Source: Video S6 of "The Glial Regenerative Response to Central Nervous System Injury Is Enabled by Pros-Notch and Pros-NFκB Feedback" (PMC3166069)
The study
The authors dissect the ventral nerve cord (VNC) from Drosophila larvae, stab it from the dorsal side into the neuropile (the bundles of CNS axons and Interface Glia) with a fine tungsten needle, keep it in culture, and test how genes acting in glia affect what follows.

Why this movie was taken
It is one of a set of confocal time-lapses of stabbed VNCs with different glial gene manipulations. Here the transcription factor Prospero (pros) is over-expressed in Interface Glia with the alrmGAL4 driver (UASDsRed/+;G9/UASpros;alrmGAL4/+). Left panel, merge: axons green, glia magenta. Middle, greyscale: G9-GFP protein trap, labelling all CNS axons. Right, greyscale: DsRed in Interface Glia only. Images are projections of several confocal slices. The clock gives hours after stabbing, 7 to 15 h, in 9 frames (about 1 h apart). No scale bar; the stab site is not marked in the frames.

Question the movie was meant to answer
With pros over-expressed in Interface Glia, does the injured axonal neuropile change over these hours, and if so how, and where are the labelled glia?

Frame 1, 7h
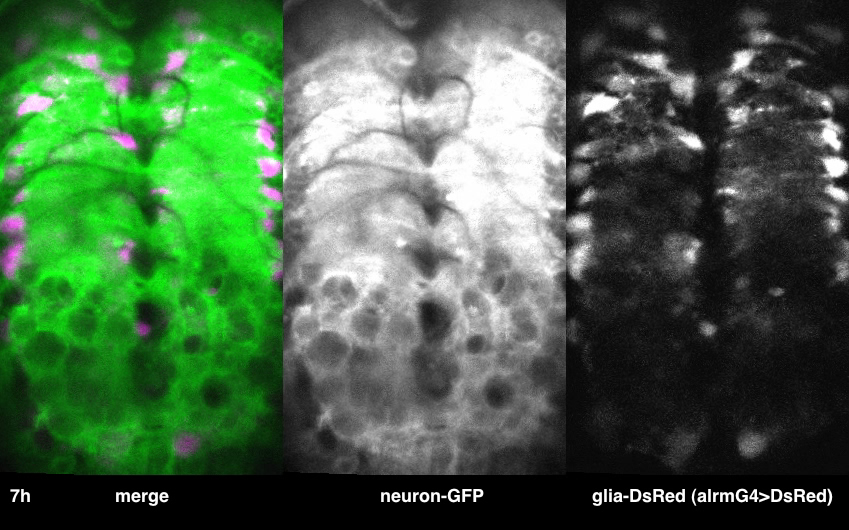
The larval VNC contains two longitudinal tracts of axons and synapses joined across the midline by commissures. Interface Glia normally border this neuropile, and astrocyte-like members send fine processes among the axons, supporting synapses and clearing transmitter and debris. Stabbing severs axons and disrupts this partnership. From other work, glia can engulf debris and divide after injury, and Prospero helps control their differentiation and capacity to respond. Here, extra Prospero in these glia tests whether they can alter the fate of the wound.

By 7 h, the neuropile is already heavily vacuolated at one end of the cord, probably the posterior. Rounded G9-GFP-poor cavities of varied size crowd both sides of the midline, separated by thin strands of remaining axonal material. Some gaps along the midline are probably normal spaces between commissures, and the fine dark arcs farther forward are probably tracheae. The anterior neuropile remains comparatively dense. Its glia line the lateral and medial borders and extend a DsRed-positive meshwork inward, whereas only scattered labelled cells lie in the damaged region. The cavities lack strong DsRed, so they are unlikely to be swollen labelled glia; fluid-filled spaces or unlabelled cells remain possible. Whether the damage is still spreading cannot be judged yet.

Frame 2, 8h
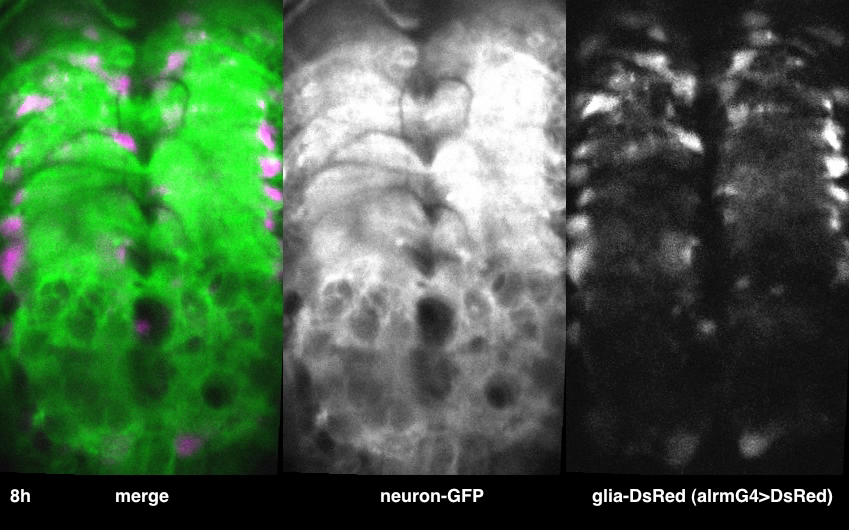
The vacuoles at the front of the injured neuropile are swelling, although the border with the dense anterior cord has barely moved over this hour. In one tract a second rounded, G9-GFP-poor cavity opens at the lateral edge of the front, beside the one already there, and the midline cavity widens by roughly a quarter in area. Behind the front the changes go both ways: in the opposite tract, spaces become less circular and more divided by axonal strands, and one large cavity loses its sharp edge. Fluid entering some spaces and draining from others, or thin partitions giving way, could reshape cavities at this pace; a small change in focal depth could account for part of it.

The Interface Glia hardly move. Their cell bodies stay in a row along the lateral border, and the lone DsRed-positive body remains at the edge of the midline cavity, somewhat dimmer. No labelled glia visibly move into the vacuolated region or fill it, so within this hour the Prospero-expressing glia show no sign of closing the wound. Fine processes below detection could still be acting there.

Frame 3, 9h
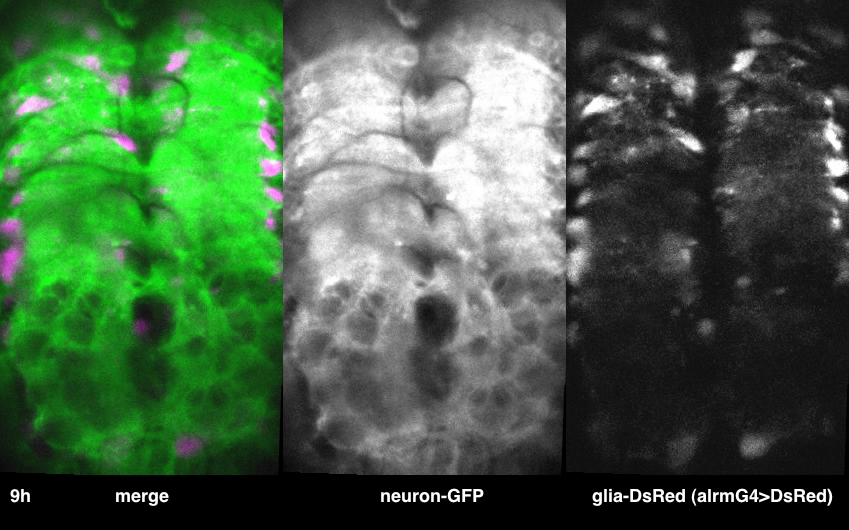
The front vacuoles keep enlarging while cavities farther back turn over, and the dense anterior neuropile still holds its border. In the more affected tract the lateral front cavity becomes darker and wider beside its neighbour, and the midline cavity widens again. The sharpest change is posterior in that tract, where a single dark, sharp-edged cavity gives way to a cluster of shallower compartments separated by G9-GFP-positive strands. In the opposite tract, a cavity near the posterior edge becomes larger and better defined, and those near the front look more clearly partitioned. Fluid redistributing between compartments, or axonal membrane and debris shifting into them, would explain both loss and gain. The anterior glial meshwork also looks crisper, so a slight focal change may contribute, and the lost cavity is not evidence of repair.

The lone DsRed-positive cell is still at the edge of the growing midline cavity, but its signal goes on falling. The other Interface Glia hold their positions, and none visibly accompanies the cavity changes, so this remodelling probably does not depend on glial cell bodies migrating in.

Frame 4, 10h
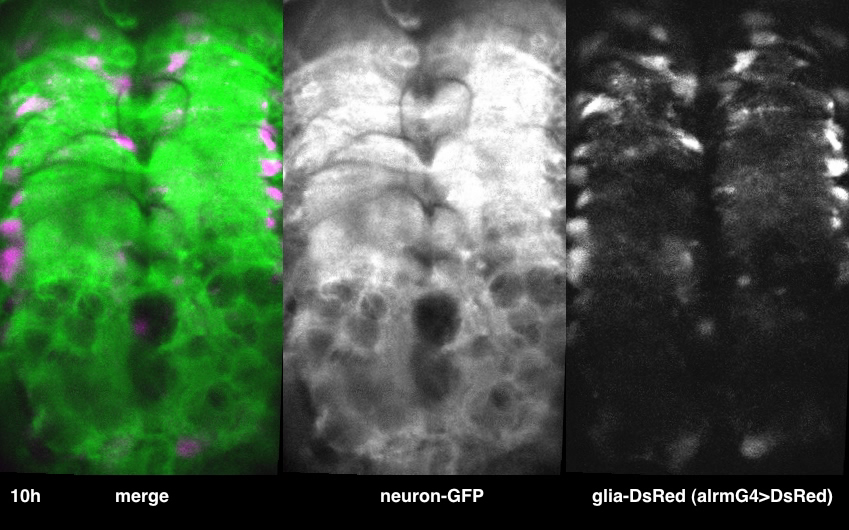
The vacuoles nearest the intact neuropile go on swelling, and the axonal signal ahead of them now begins to fall. In the more affected tract, the lateral front cavity reaches a large, dark, rounded form, its neighbour is rounder, and thin axonal partitions separate them; just ahead the G9-GFP becomes patchy, most clearly in a narrow strip near the medial side of the tract. The opposite tract changes in the same direction, more weakly, and the midline cavity is now about half as large again in area as at 7 h. Rounding suggests that fluid is entering or that neighbouring spaces are merging, which would squeeze or tear the surviving axons between them. The cavity that had sharpened near the posterior edge by 9 h blurs again, so focus or continuing local exchange still matters.

The Prospero-expressing glia stay along the lateral border, and none enters the enlarging cavities. The lone cell beside the midline cavity is now at about half its 7 h DsRed brightness; it could be shifting out of focus or losing reporter, and nothing here shows that it is dying.

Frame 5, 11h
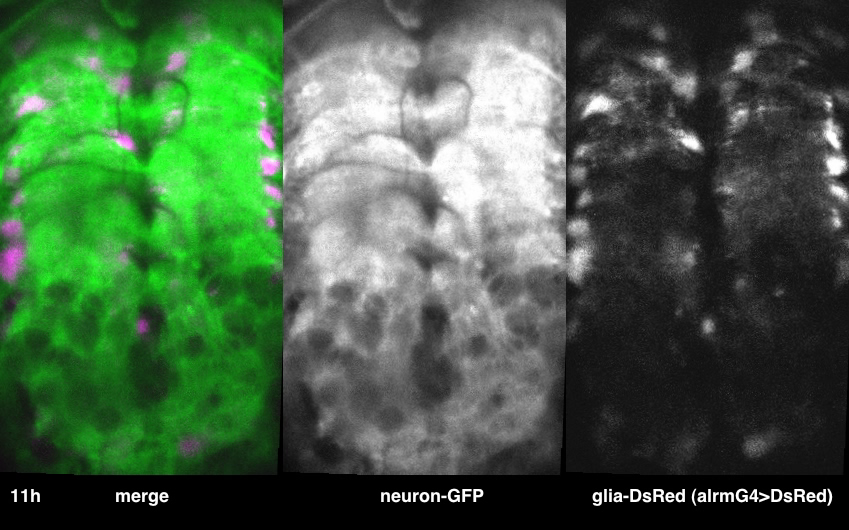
The largest midline cavity narrows sharply around its lone glial cell, so vacuoles may shrink as well as swell. Its broad, round G9-GFP-poor space becomes a pocket roughly as wide as at 7 h, with axonal material closer on both sides, while the midline space just behind it becomes better defined. Fluid may have drained backward, letting the surrounding neuropile relax inward. However, the lone cell's DsRed doubles in the same hour, back to its 7 h level, having dimmed while the cavity widened; a shift in depth could therefore produce much of both changes.

The front of the more affected tract stays swollen, but its compartments become less regular and their partitions fade. Ahead of it, the narrow medial strip of weak G9-GFP deepens and reaches slightly farther forward, while the neuropile lateral to it keeps its signal, so axonal material is probably being lost or displaced along that line. A posterior cavity shrinks to a small dark spot. The neuropile remains riddled with holes, so none of this is net repair.

The recovery of the lone cell's DsRed argues against reporter loss or death. It barely moves, and the lateral glia stay in place; whether it helps draw the cavity closed is unknown.

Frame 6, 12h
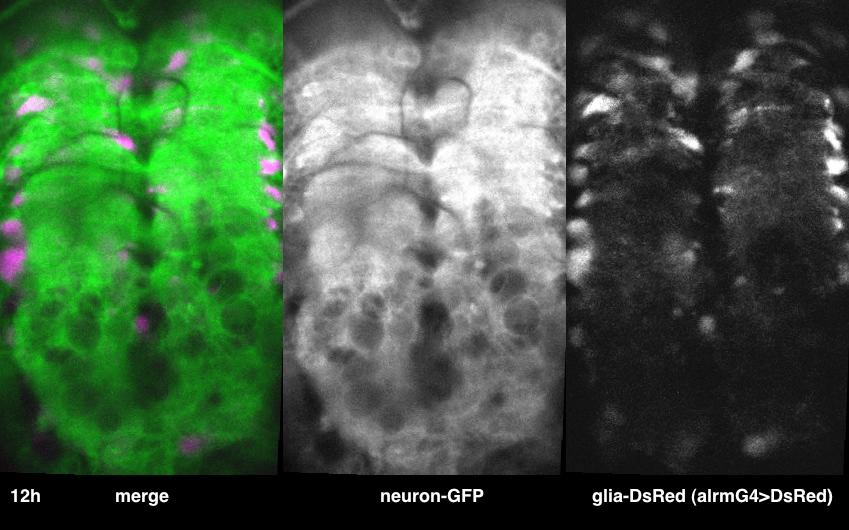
Vacuolation now spreads visibly forward into neuropile that was still dense, mainly in one tract. A chain of rounded, G9-GFP-poor compartments stands out ahead of the old front, where the axonal signal had been patchy, and its medial part forms a narrow strip pointing forward. Swelling of degenerating axons or fluid entering between them could produce such spaces by pushing G9-GFP-positive membranes into thin partitions; sharper focus may exaggerate the rims, but not easily the steady fall in signal. The large lateral cavity at the old front disappears within the hour, and material nearly as bright as the neighbouring neuropile takes its place, while the two cavities medial to and behind it become rounder and sharply rimmed. Its fluid may have passed into them, or it may have left the focal depth. The opposite tract gains clearer round compartments, but its front moves less.

The new compartments lie where the fine DsRed meshwork was already weak at 7 h, so glial processes are not visibly lost as the vacuoles arrive. In the opposite tract the meshwork brightens a little just ahead of its vacuoles. The lateral glial cell bodies stay put, and none moves toward the advancing damage. The midline cavity beside the lone cell widens slightly, so its narrowing by 11 h did not lead to closure.

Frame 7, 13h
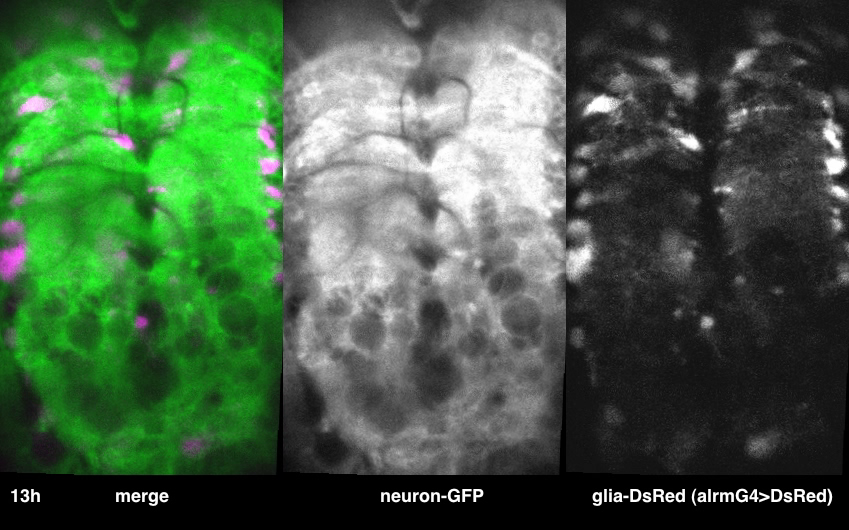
The new vacuoles ahead of the old front persist and become better defined, so the forward spread by 12 h was not a passing focal effect. In that tract, the narrow chain of G9-GFP-poor compartments now reaches slightly farther into the dense neuropile, and the large cavity behind it grows and stays round, with a thin axonal rim. Continued fluid entry or merging would explain this. The opposite tract mostly exchanges space: one cavity rounds up, while darker pockets beside and behind it break into small bubbles or fade, and its front barely moves.

The glia still do not fill the gaps, but more of their processes show. The lone midline cell looks more compact, with a faint DsRed-positive strand trailing behind it, perhaps a process, and a similar strand runs backward along the posterior lateral margin toward a DsRed-positive body that has slowly brightened there since about 11 h. In the less affected tract the meshwork just ahead of the vacuoles strengthens, and the medial DsRed patch brightens again to nearly its 7 h level. Processes could be extending, or they could be coming into focus. The lateral cell bodies stay in place, though some dim.

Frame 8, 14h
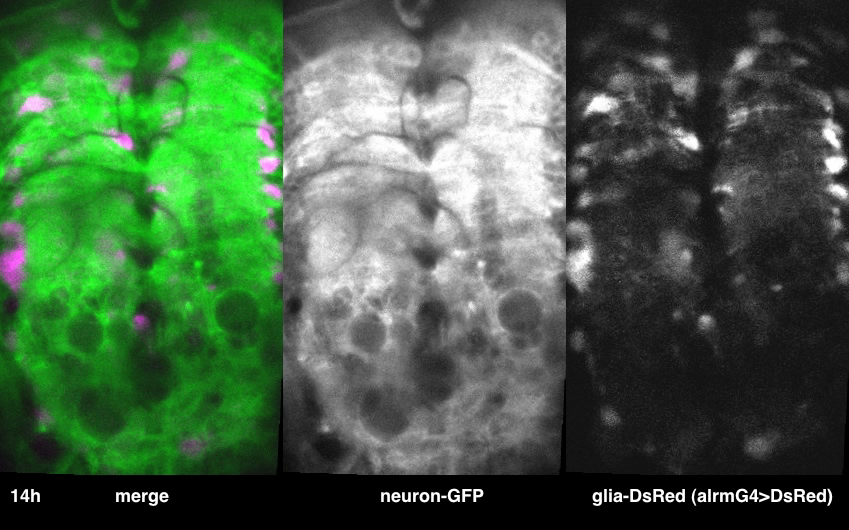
The axonal loss goes on creeping forward along a narrow strip while the cavities behind it consolidate into fewer, rounder spaces. In the more affected tract, the rounded compartments beside the strip lose their outlines, but the strip of weak G9-GFP itself stays dark and its tip moves farther into the dense neuropile. Its line runs along the cord, so degeneration of a longitudinal axon bundle is a possible cause, though the movie does not trace single axons. The dark cavity just behind the front largely disappears as the large one behind it expands and becomes nearly circular with a crisp axonal rim; the two may have merged, but a shift in depth could also hide the first.

In the opposite tract, one cavity rounds up and a diffuse posterior dark area resolves into a large, bounded space. Rounding suggests fluid pressure against a continuous membrane rim rather than healing, since the neuropile stays riddled with holes.

The Interface Glia still do not enter them. The lone midline cell stays compact and in place, with its strand behind it, and the medial DsRed patch persists. The body on the posterior lateral margin becomes about twice as bright and now stands out, with a thin DsRed-positive strand running to it along the margin. It brightens where it lies, so rising reporter or a change of depth fits better than migration.

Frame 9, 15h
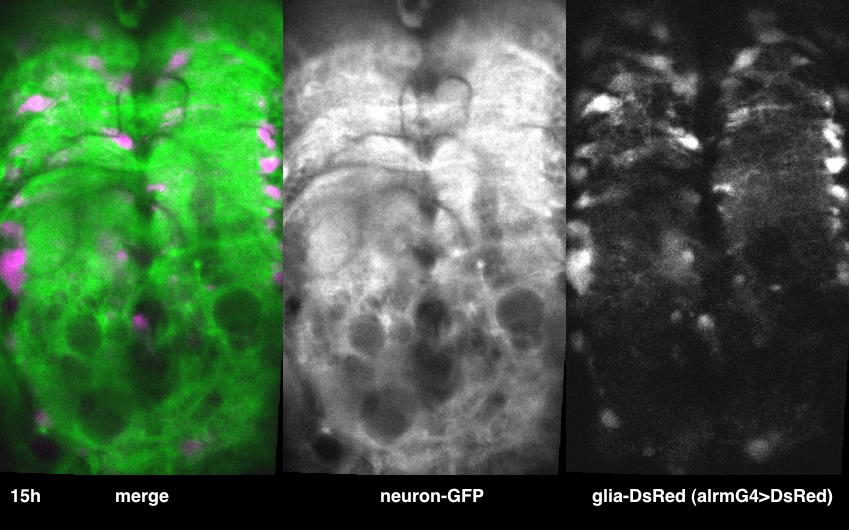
The wound is still changing at 15 h: axonal loss lengthens forward and the largest vacuole keeps growing. In the more affected tract, the narrow strip of weak G9-GFP advances again, with the steepest hourly fall yet at its tip, while the neuropile on either side stays bright. Since 7 h its tip has moved forward by roughly half the width of a tract. The large cavity behind gains about a quarter in area and keeps its rim, and a small pocket behind it becomes clearer. In the opposite tract the rounded cavity's rim softens, and the midline cavity beside the lone cell widens a little. Continued fluid entry would explain the growth; slight focal drift may account for the smaller changes.

The rounded compartments lateral to the strip have not re-formed, and diffuse G9-GFP-positive material lies between the remaining cavities. Some spaces may have collapsed or refilled, but the signal cannot distinguish regrown axons from compressed axons or debris.

The Prospero-expressing Interface Glia stay along the borders. The lone cell persists beside its cavity, the body on the posterior lateral margin remains bright, and the meshwork in the less affected tract still reaches the edge of its vacuoles. Any influence they have on the wound therefore does not visibly involve cell bodies filling the holes; fine processes or secreted signals remain possible.

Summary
The larval neuropile combines axons and synapses with Interface Glia, which border it and send processes inward. At 7 h the neuropile was already vacuolated at the posterior end, where labelled glia were sparse, while the anterior part was dense. From 7 to 10 h the midline cavity and those at the front of one tract swelled, while cavities behind them appeared and broke up. At 11 h the midline cavity narrowed to about its 7 h width, as the lone glial cell beside it brightened again, so a depth shift may explain much of this. At 12 h the large lateral front cavity disappeared and new compartments stood out ahead of the front. From 10 h a narrow strip of weak G9-GFP lengthened forward in that tract and was still advancing at 15 h. From 12 to 15 h one cavity behind it grew to nearly twice its area, and many small spaces gave way to fewer, larger ones. Fluid movement and merging are likely causes, but neither was measured. Glial bodies stayed at the borders or beside the midline cavity.

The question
Yes, the injured neuropile changes, and it does not heal by 15 h: vacuoles swell, shrink and coalesce, and axonal loss spreads forward in one tract. The 7, 10, 12 and 15 h frames show this best. Some posterior areas and the front of the less affected tract look more continuous at the end, so any repair is local. Labelled glia mainly line the lateral and medial borders, with an anterior meshwork and few cells in the damaged region; no cell bodies visibly migrate in to fill holes. In a wild-type cord of the same series, most vacuoles are gone by 16–20 h and labelled glia sit in the midline wound, but there all glia are labelled and the lesion differs. Continued expansion agrees with the report that too much Prospero gives fewer glia after injury and larger lesions (PMC3168872), but one cord without a matched control, time before 7 h or full depth cannot attribute it to Prospero.

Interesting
1. The weak G9-GFP strip runs along the cord and advances by roughly half a tract's width, while neighbouring neuropile keeps its signal. It could be a longitudinal axon bundle degenerating away from the wound, or an overlying structure. High confidence in the spread, low in the cause; test with single labelled axons and full stacks.

2. The vacuoles spread into a part of one tract where the DsRed meshwork was already weak at 7 h; the opposite tract, with more meshwork, held its front, and its meshwork there strengthens from 12 h. Loss of glial processes may precede axonal damage, although the strip's tip later passes into neuropile that has meshwork. Moderate confidence in the pattern, low in the cause; test with membrane-tagged glia from 0 h.

3. A DsRed-positive body on the posterior lateral margin is faint at 7–10 h, brightens from 11 h and is distinct by 14 h, with a strand running to it. It brightens in place, so rising reporter or focus is likelier than arrival. Moderate confidence; test with nuclear-tagged glia and division markers.

4. Small, bright G9-GFP accumulations among the cavities strengthen at 13–15 h, one at the medial edge of the strip. They could be swollen axon ends, compressed membrane or debris. Moderate confidence that they are present, low in their identity; stain for degeneration and engulfment markers.

